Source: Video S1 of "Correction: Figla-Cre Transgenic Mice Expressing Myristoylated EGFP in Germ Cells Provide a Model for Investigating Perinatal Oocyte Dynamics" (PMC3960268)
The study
The authors use mice in which Figla-Cre turns on myristoylated (membrane-targeted) EGFP in germ cells, and use them to follow oocytes around the time of birth. They film cultured newborn ovaries from normal and Figla null mice.

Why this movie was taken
It shows the normal newborn ovary during its first day in culture; a separate movie shows a Figla null ovary. Green is EGFP in germ cells. The text available does not define red; it is probably the membrane tdTomato of a two-colour Cre reporter, marking cells without Cre recombination, mainly somatic cells. A white square marks a region the authors want to point out. There is one panel, with a printed clock from 0 to 680 min over 69 frames (about 10 min per frame). Scale bar 50 µm.

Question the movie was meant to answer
How do germ cells and the surrounding cells behave in a normal newborn ovary during the first day of culture, in the whole ovary and in the marked region, and does their arrangement change?

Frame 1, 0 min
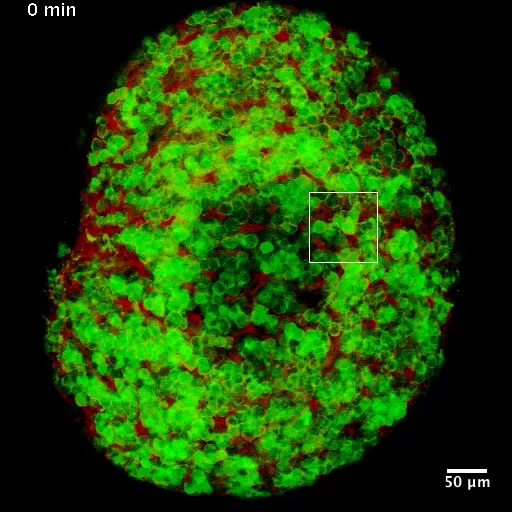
The newborn mouse ovary is converting clustered oocytes into its lifetime reserve of single follicles. From other work, germ cells arrive at birth in nests, or cysts, arrested in late meiotic prophase I. Somatic pregranulosa cells push between them while many oocytes die, and each survivor is wrapped in a flat somatic layer as a primordial follicle. FIGLA, an oocyte transcription factor, is needed for that last step. Here its promoter drives Cre, so myristoylated EGFP outlines germ cells that have recombined, while the second signal is probably membrane tdTomato in unrecombined, mainly somatic cells. Filming the normal ovary asks whether oocytes stay put or rearrange as nests resolve.

At the start, oocytes dominate the tissue, packed shoulder to shoulder out to the ovary's edge. Many show rounded membrane outlines roughly 15 µm across; others merge into solid bright masses, where stacked membranes may overlap in depth. Somatic cells appear as thin strands and small islands between the groups, with more at the indented flank, possibly near the hilum. This fits an ovary still rich in nests, though touching neighbours cannot be proven to share a cyst. The marked region mixes a bright oocyte cluster with somatic patches, and one frame cannot yet show any movement.

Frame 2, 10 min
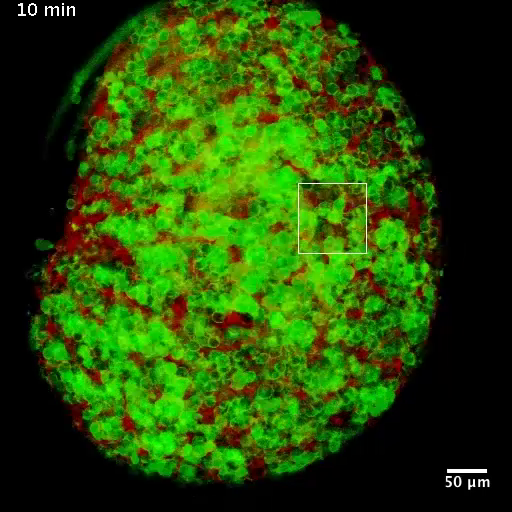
The ovary as a whole has shifted and probably settled on its support, while its oocytes have mostly kept their neighbours. The margins, the marked region and the interior moved together by about 18-22 µm, a little more than one oocyte diameter, so this is bulk displacement and not cell migration. The rounded oocyte cluster beside the marked region, the mass at the lower flank and many somatic islands near the edge are still recognisable in the same arrangement.

The centre changed most: dimmer oocytes, somatic strands and a dark gap have given way to densely packed, bright germ cells. Ten minutes is too short for so many oocytes to migrate in, or for Cre to switch on new EGFP. The tissue probably flattened or tilted, bringing a different layer into focus. Inside the marked region the bright oocyte cluster persists, but the somatic patches around it look different, plausibly for the same reason. Nothing here yet demonstrates nest breakdown.

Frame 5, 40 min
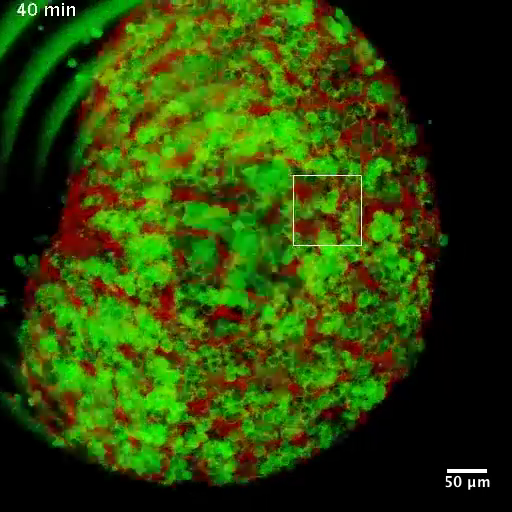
The oocytes keep their neighbours while the ovary continues to creep on its support. The marked region, the rounded oocyte cluster beside it and the somatic patch below the centre all drift together by about 12-15 µm. The lobe below the indented flank moves outward by a similar amount, so drift explains it; distances within the tissue hardly change, and there is no clear sign of spreading yet. Blurred arcs of signal outside the lobe and the upper margin run parallel like contour lines, suggesting that several optical sections of a curved tissue are combined.

At the centre, the packed EGFP-bright oocytes dim from about 30 min and lose their crisp outlines, yet the somatic strands threading between them stay in place and stand out more. Synchronous oocyte death is unlikely, because the dimming is regional, quick and without visible fragmentation, and membrane EGFP should not turn over this fast. The imaged depth has more probably shifted again, exposing fainter cells.

In the marked region, the bright oocyte cluster persists while somatic signal grows beside it. That could be somatic cells moving in, but the neighbouring focal change makes this weak evidence for nest breakdown.

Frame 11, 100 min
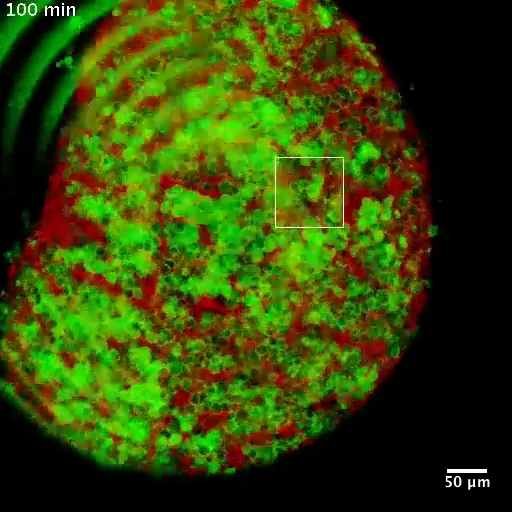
The central oocytes were not lost: their EGFP signal recovers and rounded membrane outlines return, mainly between 80 and 100 min, around the same somatic strands. Dying cells could not restore their membranes this way, so this strengthens the view that the earlier dimming came from a shift in the imaged depth.

The ovary is still creeping on its support. The oocyte cluster in the marked region travels about 25 µm, while the clusters nearer the outer margin move somewhat less and the lower lobe moves about 30 µm outward. This uneven displacement widens distances within the tissue by about 3%, so soft tissue is spreading slightly, with neighbouring groups carried along together.

In the marked region, the bright oocyte cluster persists, but the somatic patches on its inner side fade and mix with EGFP signal. That reversal weakens the earlier hint of somatic cells moving in. The second marker strengthens along the outer margin, but it also rises across the whole ovary, including in EGFP-bright areas, so this need not mean that somatic cells have gathered at the surface. Nest breakdown remains undemonstrated.

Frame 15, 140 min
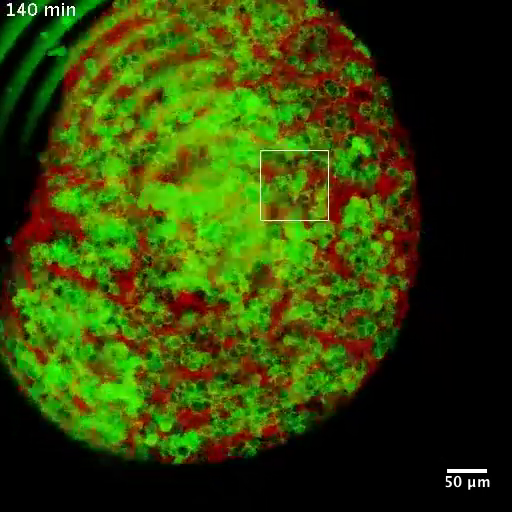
The oocytes away from the centre still sit in the same groups, while the central tissue is again changing depth within the imaged layer. From 110 min, bright, blurred EGFP signal spreads down from above the central cluster. By 140 min it has hidden most of the somatic band above that cluster and the strands within it, along with most rounded oocyte outlines. Oocytes at this stage no longer divide, and such a rapid, regional gain is unlikely to be new EGFP. Crisp membranes in the lower and outer cortex argue against a general brightening. A dense germ-cell layer has probably moved into the focal range, so the covered somatic cells need not have left.

The ovary keeps creeping. The tissue in the marked region and the somatic patch below the centre move about 25 µm, the indented flank nearly 30 µm and the outer clusters about 18 µm. Distances within the tissue grow by a further 2-4%, so it is still spreading slightly. In the marked region the oocyte cluster persists with somatic signal beside it, and no oocyte clearly separates from its neighbours.

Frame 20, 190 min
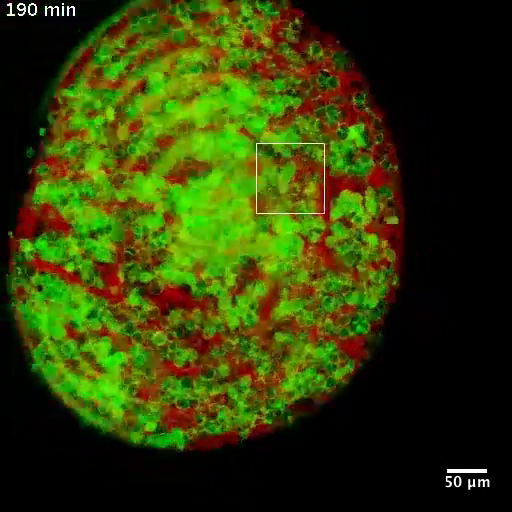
The ovary is rounding its outline while the tissue inside keeps spreading, so its oocytes are carried along in the same groups but slightly farther apart. The oocyte clusters near the outer margin move by about 11-13 µm, the somatic patch below the centre by 18 µm and the far flank by about 20-24 µm, which widens distances within the tissue by about 3%. The outer and lower margins nevertheless move inward by 16-21 µm, more than drift alone would carry the outer one, and the indented flank becomes smoother. Uniform contraction does not fit, because the interior is not shrinking. Tilt, or a rim that rounds out of view after dissection, could combine both changes.

At the centre, rounded oocyte outlines partly return around 160-170 min, before blurred EGFP covers them again. The somatic band above reappears, fades and returns within tens of minutes, so its cells had not left; unstable imaging depth remains likeliest.

On the outer shoulder, single oocyte outlines lie within somatic signal, as they already did at 140 min. They could be early follicles, but this view cannot show complete enclosure. The drawn square stops following the tissue at 160 min, so cells now shift slightly within it. Its oocyte cluster persists without clear separation.

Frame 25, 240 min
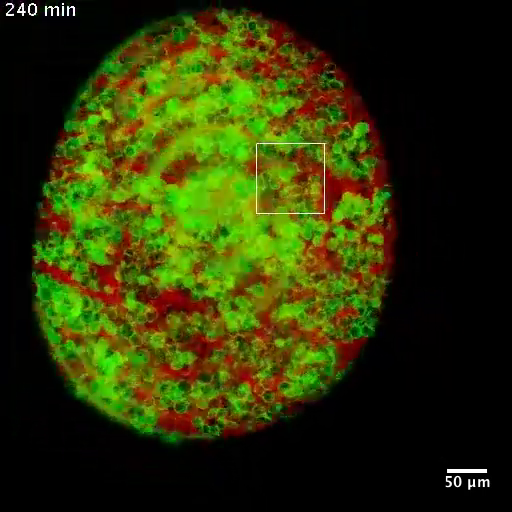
The ovary's imaged outline shrinks fairly steadily while its interior stays put, so the oocytes are not being drawn together. The margin next to the long somatic strand moves in by about 30 µm and the opposite one by about 10 µm. Yet the somatic patch below the centre and the outer oocyte clusters shift only 3-5 µm, and distances within the tissue grow very slightly. The retreating edge therefore approaches the outer clusters. Whole-tissue contraction would have closed the gaps between interior groups. More likely the edge is curling, or a smaller part of the domed ovary is in focus, so rim cells leave view without dying.

Across the lower centre, rounded oocyte outlines return as the blurred EGFP layer recedes upward, again fitting a depth change.

In the marked region, the bright, elongated EGFP body gives way around 210-220 min to ring-like oocyte outlines. That could look like a nest separating, but no oocyte can be tracked leaving a neighbour, so a new depth is likelier.

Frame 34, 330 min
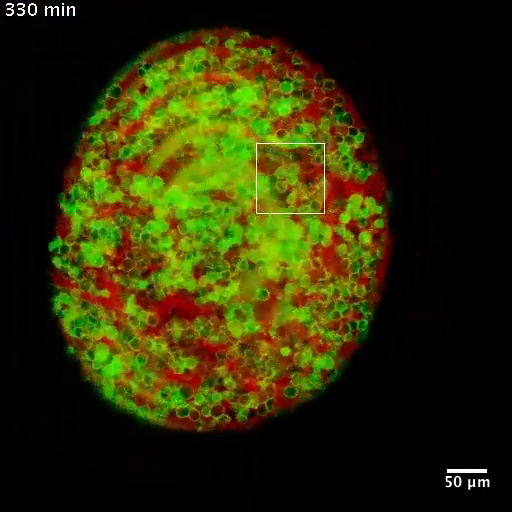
Oocytes become easier to see as individual rounded cells, and groups on the outer flank start to slide toward the ovary's edge. The oocyte cluster beside the marked region moves about 10 µm outward as a group while the somatic patch below the centre stays within about 1 µm. Meanwhile the rim retreats by about 20 µm beside the long strand and at the upper pole, but by only about 5 µm outside this cluster, so the cluster's distance from the edge falls from about 40 to 26 µm. Near the strand, rim tissue shifts inward by 5-10 µm. The face of the ovary is therefore not contracting evenly; its edge is probably curling or rounding over and carrying oocyte groups with it.

The blurred EGFP layer over the centre breaks up mainly between 270 and 300 min, revealing packed oocytes and a small somatic strand. Uncovering of a different depth explains this better than germ-cell growth. The second marker also rises by about 15%, in EGFP-bright areas as well as somatic patches, so a stronger signal is not by itself evidence of somatic invasion.

In the marked region, a small group of rounded oocytes becomes distinct from about 280 min, bordered by somatic signal. This is compatible with nests loosening, but widespread sharpening means focus could account for it; no somatic cell is seen pushing between two tracked oocytes.

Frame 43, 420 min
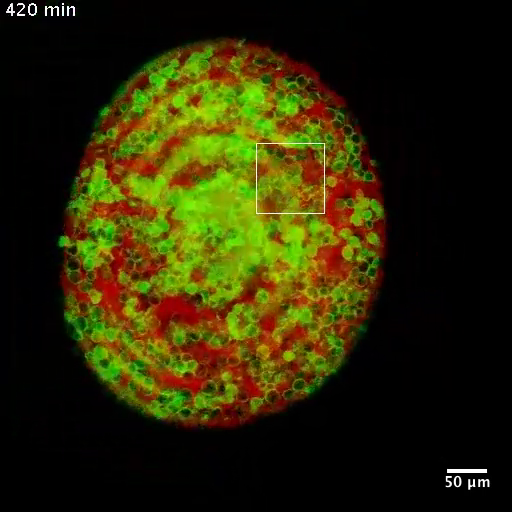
The oocytes hold their neighbourhoods, but the outer cluster keeps nearing the edge as the ovary's imaged rim closes in. Two neighbouring margins retreat by 11-15 µm and the opposite ones by 5-8 µm. The somatic patch below the centre moves about 1 µm, whereas the outer cluster slides another 6 µm outward and now lies only about 12 µm from the rim. Along the retreating margin, bright oocyte masses give way to large rounded outlines with dark interiors, as expected if a domed, rounding tissue presents a different layer.

Above the centre, curved somatic bands become clear from about 340 min, while blurred EGFP spreads over the packed oocytes just uncovered, mostly after 390 min. The bands run parallel, like contour lines round the dome, so they may be steps between combined optical sections and not somatic tracts. These opposite changes again point to shifting depth, not oocyte growth or loss.

In the outer cluster, about five oocytes become separately visible around a small gap and more somatic signal shows between its members. This could be nest loosening, or stretch and a changed viewing angle as the group nears the edge. In the marked region, the distinct rounded group blurs and somatic signal beside it persists, which weakens the loosening suggested there at 330 min.

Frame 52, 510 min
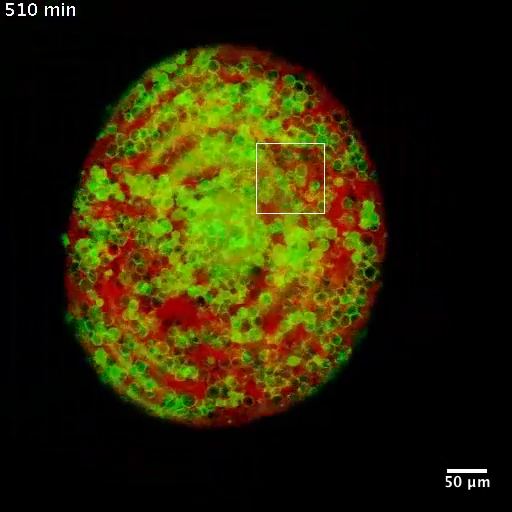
The ovary's rim has nearly stopped retreating, but the outer oocyte cluster still slides outward and reaches the edge. The imaged margin moves by about 8 µm at the upper pole and 5 µm on one flank, while the ring-like oocyte group and the somatic patch beside it stay within about 5 µm. The outer cluster instead moves 10-12 µm toward the margin, and its separate rounded cells narrow into one merged bright column by 510 min. Foreshortening as the group passes over a rounded edge would explain this better than oocytes fusing. The cells travel together, so the tissue beneath is probably carrying them; independent crawling is less likely.

Above the centre, EGFP signal gradually covers the curved somatic bands, while on the nearby shoulder a row of rounded oocytes sharpens within somatic signal, mostly from about 460 min.

In the marked region, a few rounded outlines become clearer among somatic signal from about 460 min. Somatic cells could be enclosing them, but a new plane is just as plausible, since no somatic process is seen advancing between tracked oocytes.

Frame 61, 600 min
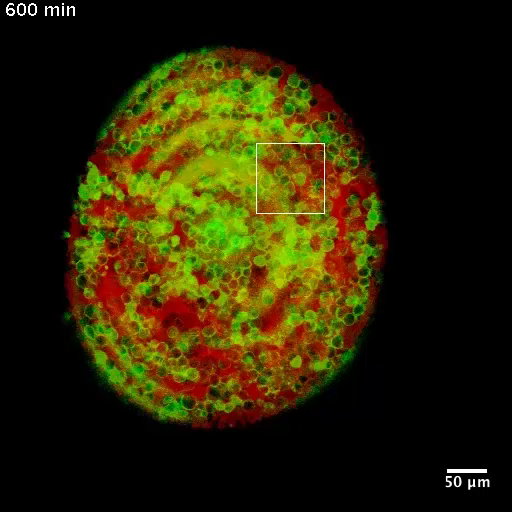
The ovary has nearly stopped settling and its oocytes hold their groupings, so this looks like a stable tissue seen more clearly. Most margins move by only a few micrometres, and the lower somatic patch and adjacent oocyte group hardly move. Bright oocyte clusters at the edge on both flanks shift about 5 µm farther outward, each as a group, so outward carriage of the tissue continues but slowly.

At the centre, the blurred EGFP mass resolves into packed, rounded oocytes, partly from about 560 min and most sharply at 600 min. That last step is abrupt, adds grain across the whole tissue and brings no cell movement; it comes from a finer-recorded video frame, so many nests opening at once is not the explanation.

In the marked region, several rounded oocytes become distinct on the inner side, with somatic signal around and between them. Some may be enclosed individually, but their sudden clarity cannot show that somatic cells have just separated them; nest breakdown remains undemonstrated.

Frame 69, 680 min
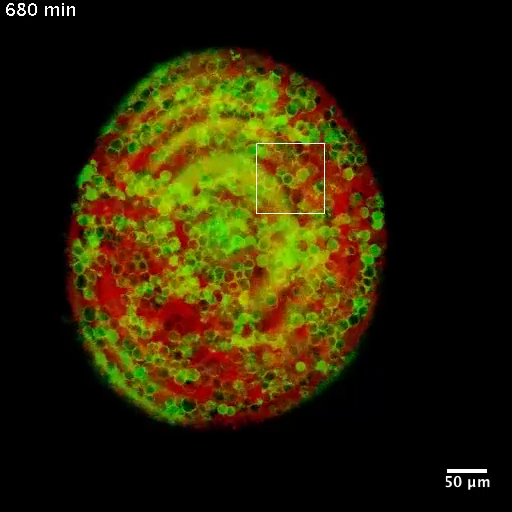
The ovary has settled, and its oocytes end the recording in the same neighbourhoods. The margins and the lower somatic patch shift by only a few micrometres, although the outer cluster creeps about 5 µm more along the edge-ward path it has followed. The central EGFP looks softer again at 610-640 min, mainly because the unusually fine detail recorded at 600 min is lost; it then dims a little, and rounded oocytes and thin somatic strands show clearly by 650-680 min. No central oocytes are seen dying or re-forming.

Along one flank, the merged bright column at the rim shows separate round oocytes again, and in the lower cortex an irregular EGFP-bright cell becomes rounder. These could be nests loosening and cells relaxing, or simply a new viewing angle. Bright specks appear at the upper pole at 650-660 min and could be oocyte fragments, but no parent cell is seen breaking up.

In the marked region, a few oocyte outlines stay distinct, bordered by somatic signal. Over 680 min, then, oocytes look more individual and their groups lie farther apart, while neighbours mostly stay neighbours; nest breakdown and follicle enclosure are plausible but not directly shown.

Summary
The newborn ovary turns clustered oocytes into single follicles. From other work, pregranulosa cells push between oocytes and many oocytes die; without FIGLA, primordial follicles do not form at birth and germ cells are lost within days [PMC1906760]. At 0 min EGFP-labelled oocytes dominate the tissue, packed in groups with thin somatic strands between them. The ovary drifts until about 190 min, carrying neighbouring groups together. Its imaged outline then rounds and shrinks, mostly by 420 min, while the tissue within it does the opposite: from 40 min onward distances between interior groups slowly grow, by roughly 12-20% overall. An outer oocyte cluster beside the marked region ends about 276 µm from the somatic patch below the centre, up from about 217 µm, and reaches the rim by 510 min. This fits tissue spreading across the visible face and rounding over its edge, not uniform contraction. The central EGFP signal repeatedly dims, blurs and recovers (notably 30-100 and 110-170 min), which points to shifting depth, not death or renewal of oocytes. By 420-680 min more oocytes appear as separate outlines. No oocyte division or complete enclosure is seen, and no oocyte is seen crawling away from its neighbours.

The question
Partly. Oocytes mostly keep their neighbours, but they are not stationary: groups are carried with the tissue, first by bulk drift (0-190 min), then outward toward the edge on one flank (240-680 min). The apparent arrangement changes from packed groups (0 min) to more individual oocytes bordered by somatic signal (420 and 680 min). In the marked region, a bright cluster gives way to ring-like outlines around 210-220 min and a few distinct oocytes by 600-680 min; the square is fixed from 160 min, while tissue shifts about 12 µm within it. This is compatible with nest breakdown, but stretch, viewing angle, focus and one sharper video frame at 600 min prevent proof. More second-marker signal does not prove somatic invasion: its mean level rises about 2.4-fold, including over EGFP-bright areas. The companion Figla null movie behaves differently: by 680 min its nests have broken into scattered cells and small specks, and the EGFP-covered share of the ovary falls by more than half (about 0.46 to 0.20), against about a fifth here (0.73 to 0.59). That suggests normal oocytes largely persist over this time, although each is one ovary and brightness and focus vary.

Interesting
First, oocyte groups spread apart while oocyte outlines remain about 15 µm across. Tissue stretch might therefore help open nests mechanically, or merely make them look looser (the spreading is measured, its role is a guess). Three-dimensional tracking with and without a myosin inhibitor would test this.

Second, separate oocytes look commoner near the rim than in the blurred centre at 420 and 680 min. In control fetal ovaries cultured for seven days, the few remaining nests lay near the cortex [PMC4468113], so early opening at the rim would be unexpected, and poorer clarity over the centre is a serious alternative (low confidence). Fixed ovaries stained for oocytes, pregranulosa cells and laminin would decide.

Third, some rounded outlines at 680 min show mixed or mainly second-marker signal, in the lower centre and inner flank. They could be oocytes that recombined late and retain old tdTomato, unrecombined oocytes, or oocytes wrapped by somatic membrane; a general rise in detected signal could also contribute. Separate channels with an oocyte stain such as DDX4 would distinguish these.

Fourth, the imaged ovary becomes roughly a fifth to a quarter narrower and shorter by 680 min. A rim curling or rounding over fits the spreading interior best, but focal change or cell loss could contribute. Whole-volume imaging with a cell-death reporter would separate these causes.

